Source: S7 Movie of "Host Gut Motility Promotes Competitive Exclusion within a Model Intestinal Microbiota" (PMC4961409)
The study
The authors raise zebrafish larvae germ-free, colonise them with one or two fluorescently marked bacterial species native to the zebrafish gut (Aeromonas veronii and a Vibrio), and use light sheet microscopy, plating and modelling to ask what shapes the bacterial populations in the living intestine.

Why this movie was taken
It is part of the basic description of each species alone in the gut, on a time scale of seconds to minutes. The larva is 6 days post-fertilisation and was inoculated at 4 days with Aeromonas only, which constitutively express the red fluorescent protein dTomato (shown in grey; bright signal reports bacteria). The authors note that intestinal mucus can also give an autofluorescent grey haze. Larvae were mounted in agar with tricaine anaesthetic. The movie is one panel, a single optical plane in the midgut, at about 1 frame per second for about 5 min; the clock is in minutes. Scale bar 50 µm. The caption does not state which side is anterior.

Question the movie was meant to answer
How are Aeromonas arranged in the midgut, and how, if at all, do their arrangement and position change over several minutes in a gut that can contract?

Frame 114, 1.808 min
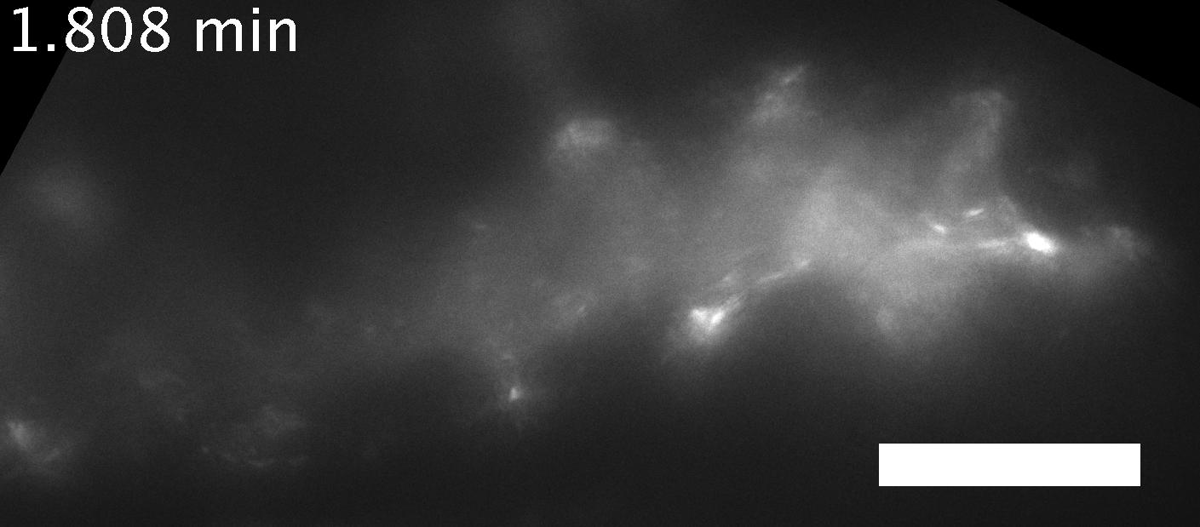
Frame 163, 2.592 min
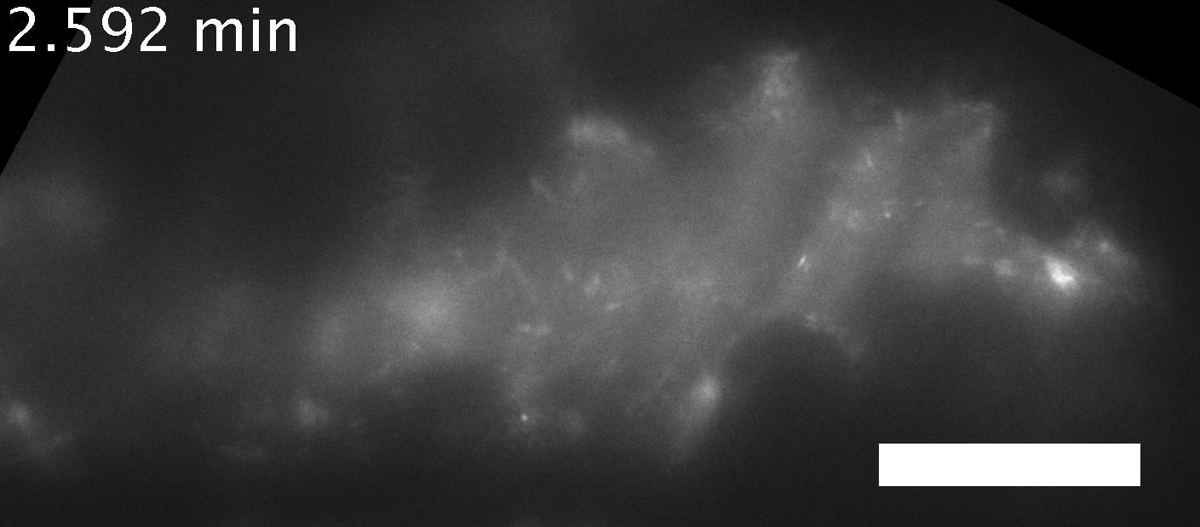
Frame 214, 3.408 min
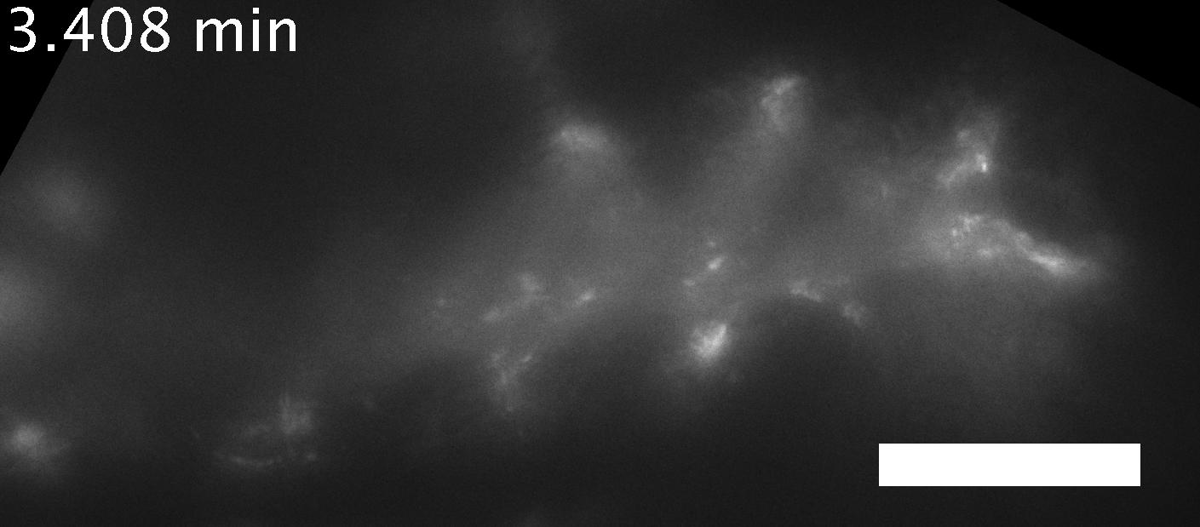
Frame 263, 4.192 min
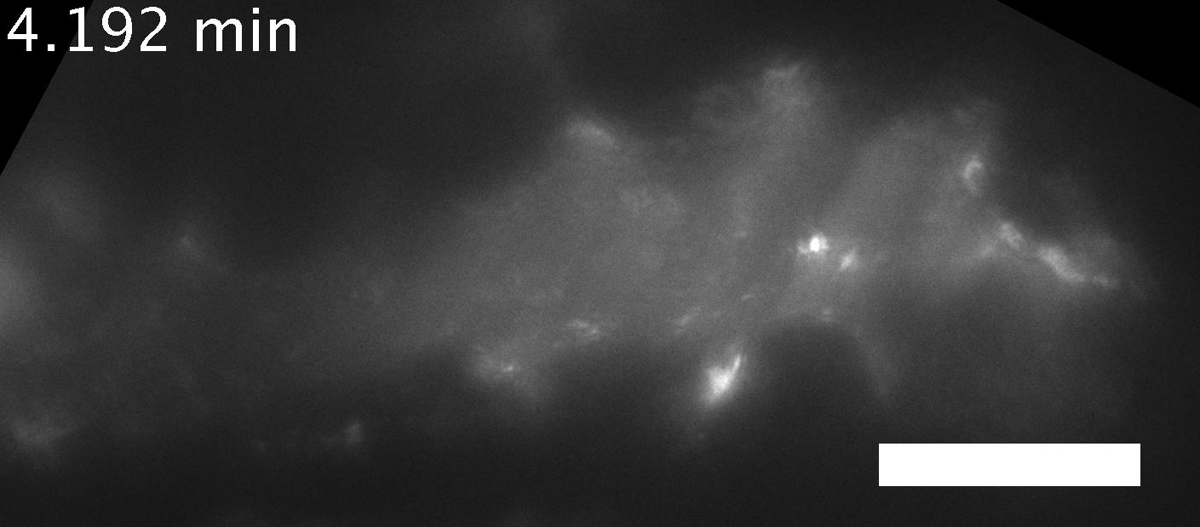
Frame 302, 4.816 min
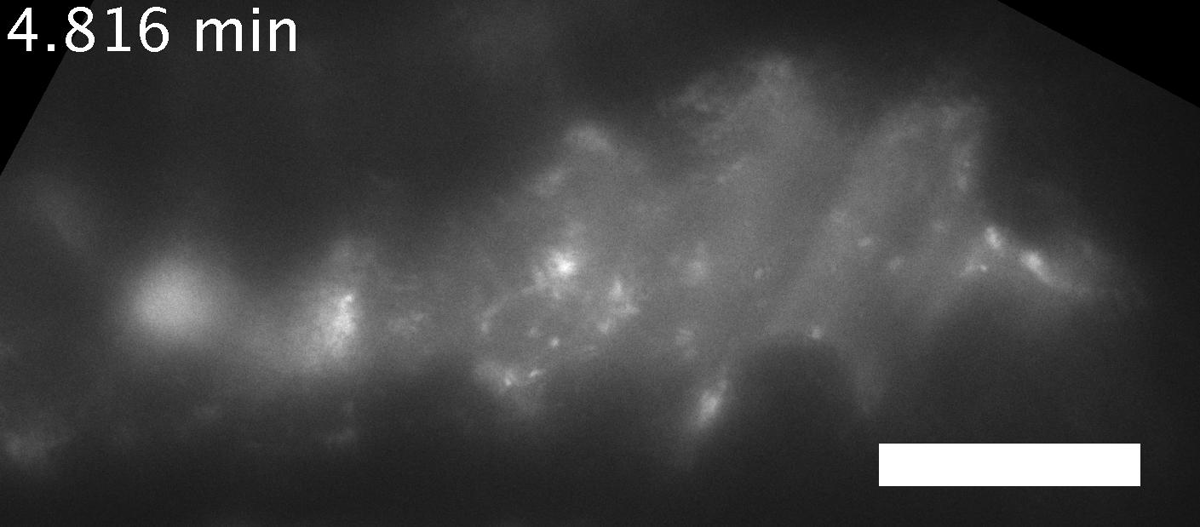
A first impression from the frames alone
A bacterial patch seems to be newly deposited on the upper wall and then retained. Seen: this dome has only diffuse haze or a faint rim in the first minute. From about frame 95-104 a discrete bright patch sits at its tip, and it is still there in most later panels to the end, through another strong bout. Inference: the passing or breaking aggregate may have left cells or mucus on the wall, so squeezes could seed wall-associated groups as well as spare existing ones. A small fold shift into focus, or loss of glare after the aggregate left, could also reveal a pre-existing patch.

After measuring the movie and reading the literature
Gut-wall patch brightens, but was not new
In one zebrafish larva a faint glowing patch on a fold of the gut wall became lastingly brighter, about twice as bright on one side, around the time a clump of bacteria was squeezed past and left, but one thin optical slice cannot tell added bacteria from material that moved into view.

First, what is missing. Deciding whether a contraction left bacteria on this fold needs a 3D view of the dome, or a label that marks the luminal mass. The movie has neither, so the cause is untested. All that follows concerns one dome in one fish.

Seen: the cap on the upper left fold brightens and stays brighter. The change is strongest in its left lobe, from about 14 in frames 30-86 to 32 in frames 113-150; only 5 of 211 frames after 91 fall to or below the early 95th percentile. Glare leaving the field does not explain this alone, because an artificially added patch is recovered through the early glare (AUC 0.95).

Also seen: the patch was not new. Both lobes exceed twice the tissue background in 75 of 83 frames between 4 and 86, and the faint arch with a discrete right-hand spot is visible there. In all three opening frames, before the mass arrives, the left lobe has a median of 22, within the later range, spread along a wider arch. The finder's own refuter is therefore met for 'newly', but not for 'more'.

Two readings remain. The first, which I prefer at about 55%, is that existing mucus or bacteria became more compact and moved into the plane as the fold changed shape. The fold goes from arch to two lobes to a squeezed cap within seconds, and four other wall regions in this movie drift 1.5-2.3-fold. The second, at about 30%, is that the aggregate or a fragment added material. Several measurements favour it: the two nearest approaches of the mass, 14.6 and 15.0 µm at frames 97 and 92, coincide with the onset; the left lobe rises after them but not after earlier passes; the brighter state lasts; and brightness barely follows in-plane position. Against it, no transfer or in-plane contact is seen, and the integrated rise begins before frame 87. Whether the cap is bacteria or autofluorescent mucus is also undecided.

'Retained' holds to the last frame, with a fall of about 40% in integrated signal. No other opened movie gives a fair repeat: 0 of 4, three unable to test it.

The source paper uses the movie for aggregate displacement; Fig 4D prints this dome without comment. The nearest paper, on E. coli collecting in gut folds, covers accumulation by motile cells, not addition by squeezing.

Verdict: lasting brightening of an existing patch is real; new deposition is possible but not shown.

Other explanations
1. Cells or mucus added from the aggregate or a fragment onto an existing patch: about 30%. For: lasting doubling of the left lobe; the nearest saturated-mass approaches, 14.6 µm (frame 97) and 15.0 µm (92), coincide with onset; left-lobe change (10 frames after minus 10 before) is +4.2, +5.3 and +7.1 at frames 92, 97 and 112, against -1.1 to +1.8 at 6 of the 7 earlier passes tested and -7.0 at the other; these windows overlap, so they are not three independent events. Fragments move beneath the dome at 86-91 and 98. Against: no transfer seen; no in-plane contact of the saturated mass; integrated rise starts before 87; frames 1-3 already bright. Out-of-plane contact is untested.
2. Loss of glare only: about 5%. For: signal below the patch falls once the mass leaves. Against: the dome brightens at 92-97 with the mass present, and an inserted patch is recovered through glare (AUC 0.95).
3. Other, including a contraction-driven rearrangement or spread of cells along the fold: about 10%. The shift of the brightest point from right lobe to left would fit, but both lobes coexist.
4. Drift, duplicate frames, display scaling: rejected.

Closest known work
Nearest: PMC10998401 (opened, passages): E. coli accumulate physically in larval zebrafish intestinal folds. Same: folds hold bacteria. Different: motile cells recorded while peristalsis had ceased, no passing aggregate. What would be new, if true, is contraction-driven addition from a non-motile aggregate; that is not shown here.
PMC4961409 (source, opened): contractions move aggregates; no wall patch.
PMC8514234 (opened, passages): clusters change by growth, single-cell fragmentation, aggregation and expulsion; breakup of large clusters 'appears to be rare'.
PMC7112236 (opened, passages): Aeromonas-like symbionts form lumenal aggregates, swimming Vibrio contacts mucosa; no passive seeding in passages read.
Four searches returned no title or abstract on wall deposition by contraction.

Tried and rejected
A fixed-window peak followed different lobes and was replaced by a dome-tracked box. A fixed-position insertion control missed the moved dome in several early frames and was replaced by a tracked one. 'Glare alone hid it' not supported. My first reading, that earlier near passes leave no step and that the 1.6-fold change is unexceptional, was weakened by the lobe test: passes at 92 and 97 are the closest and are followed by a rise, and the left lobe doubles. 'The neighbouring dome did not brighten' holds for frames 92-100 (22.2 vs 25.2) but it read 28.0 in 101-112. S8 shows another fish and another gut stretch, so it cannot measure plane motion here.

